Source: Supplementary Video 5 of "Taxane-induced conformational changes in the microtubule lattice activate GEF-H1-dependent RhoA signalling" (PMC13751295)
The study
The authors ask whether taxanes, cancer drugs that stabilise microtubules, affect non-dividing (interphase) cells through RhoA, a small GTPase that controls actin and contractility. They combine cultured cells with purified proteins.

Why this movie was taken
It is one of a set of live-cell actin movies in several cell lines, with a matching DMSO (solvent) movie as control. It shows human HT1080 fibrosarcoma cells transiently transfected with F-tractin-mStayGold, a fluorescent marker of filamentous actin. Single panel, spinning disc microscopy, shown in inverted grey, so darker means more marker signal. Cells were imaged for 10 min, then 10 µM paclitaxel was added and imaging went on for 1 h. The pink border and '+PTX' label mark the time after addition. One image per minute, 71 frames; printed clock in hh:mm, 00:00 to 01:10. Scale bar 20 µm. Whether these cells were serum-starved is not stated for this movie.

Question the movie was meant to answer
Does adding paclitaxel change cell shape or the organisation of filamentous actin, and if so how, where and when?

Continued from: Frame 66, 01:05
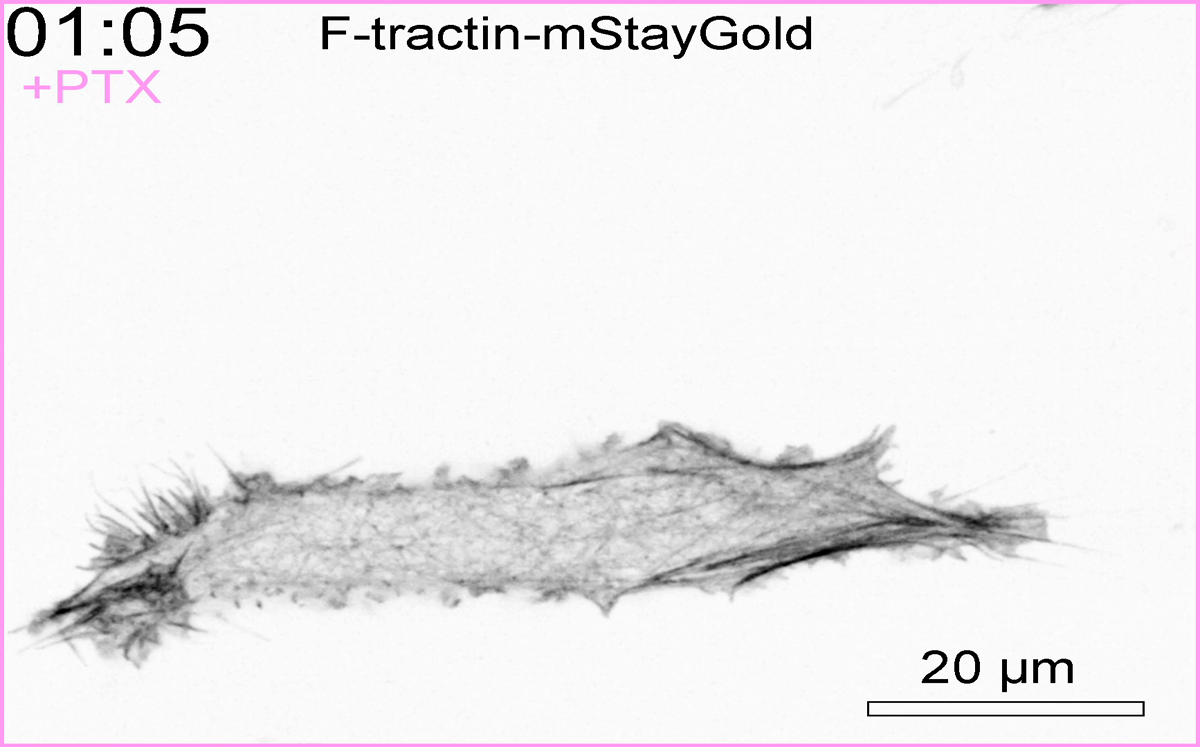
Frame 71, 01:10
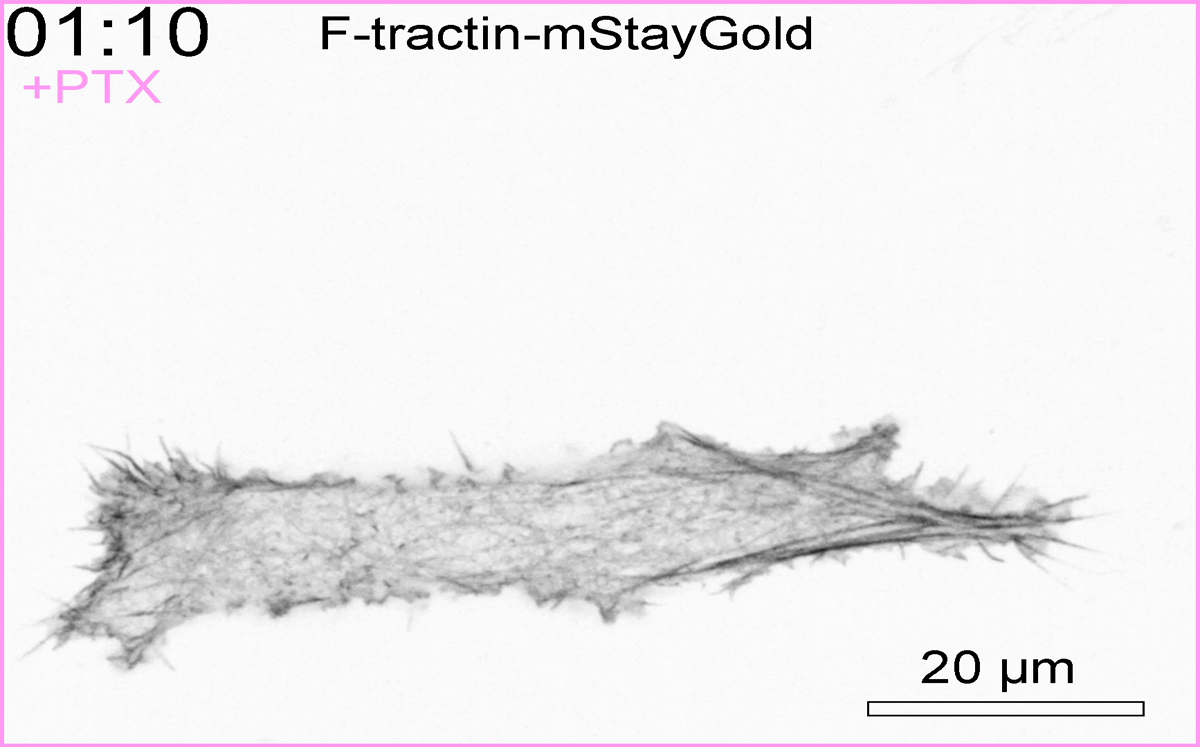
The cell ends the recording by rebuilding a broad fan, moving from a pointed, loaded end to distributed protrusion and attachment. One side's bristles fill in progressively and merge with the body mesh, and actin is dense along this margin by 01:09. The oblique bundle that bounded the body there splays and fades, while the dense actin beside the lower point thins and its tip draws back about 2 µm. Spreading over more adhesions would relieve that point.

At the opposite process, a bundle from one flank anchor sharpens by 01:08, bypassing the former front corner and running straight toward the tip. It probably carries load there, as the older cables thin. The tip advances only a micrometre or two. The neighbour's dense edge returns at 01:06–01:07, then withdraws.

In this cell, paclitaxel was thus followed within minutes by contraction and blebbing, then by recovery of shape with the drug presumably still present. The cell in the paper's DMSO movie did not shorten or bleb after solvent, which supports a drug effect on these two features. Its narrow process had withdrawn spontaneously beforehand, so retraction of one end alone would be weak evidence. RhoA remains unmeasured here.

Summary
The cell's shape reflects a balance between actin assembly pushing its ends outward, adhesions holding them, and contraction, probably by myosin II, pulling inward. F-tractin shows only the filaments. Before paclitaxel (00:00–00:10) the cell stayed about 80 µm long, with active ends, changing edge cables and a fine interior mesh. Within about two minutes of the drug, the narrow process withdrew (00:12) and then collapsed by about 20 µm in one minute (00:13), leaving thin retraction fibres, while probable blebs lined the flanks. The fan corner followed by 00:15. The main body reached its shortest, about 36 µm, at 00:16, with roughly 40% of its former spread area. It lengthened again to about 52 µm by 00:22, then shortened a second time to about 38 µm by 00:26, now framed by thick cables at the fan and along the flanks. From 00:27 the blunt end spread again over its fibres, while the fan lost its cable and withdrew by 00:33. Protrusion then gained ground in bouts, and the cell was about 75 µm long by 00:56. It roughly kept that length to 01:10, with a rebuilt fan and a bundled process. A neighbour retracted early too, then returned and withdrew repeatedly.

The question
Yes for early shape, less clearly for actin. In this cell, paclitaxel was followed by rapid shortening at both ends and blebbing (00:12–00:18), first at the narrow process and then at the fan. Frames 00:11, 00:13 and 00:16 show this best. Thick actin cables then formed along the fan margin and both flanks (00:25–00:29). In the paper's DMSO movie, the one HT1080 cell followed did not shorten or bleb after solvent and later lengthened. Its narrow process, however, had withdrawn before any addition, so the distinctive drug response is two-ended shortening with blebbing rather than retraction of one process. Bundling is weaker evidence: an arc formed before the drug (00:05), and focus shifts alter how dark actin looks. Shape largely recovered with the drug presumably still present (00:56–01:10), although some bundling remained. One complete cell and part of another cannot show how general this is. The movie does not test RhoA. In the paper's HT1080 movies, GEF-H1 becomes less microtubule-like in distribution within about a minute of paclitaxel but not of DMSO, early enough to come before this contraction. Other work links paclitaxel to GEF-H1 release and RhoA-dependent myosin II activation [PMC13559774].

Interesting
First, the cell rebuilt pointed corners within about 1 µm of their pre-drug positions (compare 00:00, 00:39 and 01:02). Retraction fibres or adhesive material left behind may guide re-spreading; around cell division, such fibres are thought to keep a memory of the earlier shape [PMC7614879]. I am confident of the positions, but not of the mechanism. Imaging paxillin, integrin and the membrane, or removing fibres by laser, would test it.

Second, contraction faded with no visible washout. In the paper's 1205Lu movie, one cell also shrank sharply after paclitaxel and then partly re-spread, so this may not be peculiar to this cell. RhoA signalling may adapt, or protrusion and adhesion may catch up while contractility stays high. In other cancer cells, taxanes leave protrusion intact and branched actin assembly opposes hypercontraction [PMC13559774], which favours the second idea without proving it here. A RhoA sensor with traction-force imaging, Arp2/3 inhibition, and a second dose after recovery would separate these.

Third, the ends changed unequally: the process collapsed before the fan, and later the blunt end spread as the fan withdrew. Adhesion strength could set the first order, and competition for actin or RhoA/Rac crosstalk the later exchange. This is tentative from one cell. Micropatterned adhesions, many cells and local photoactivation of RhoA or Rac would test it.

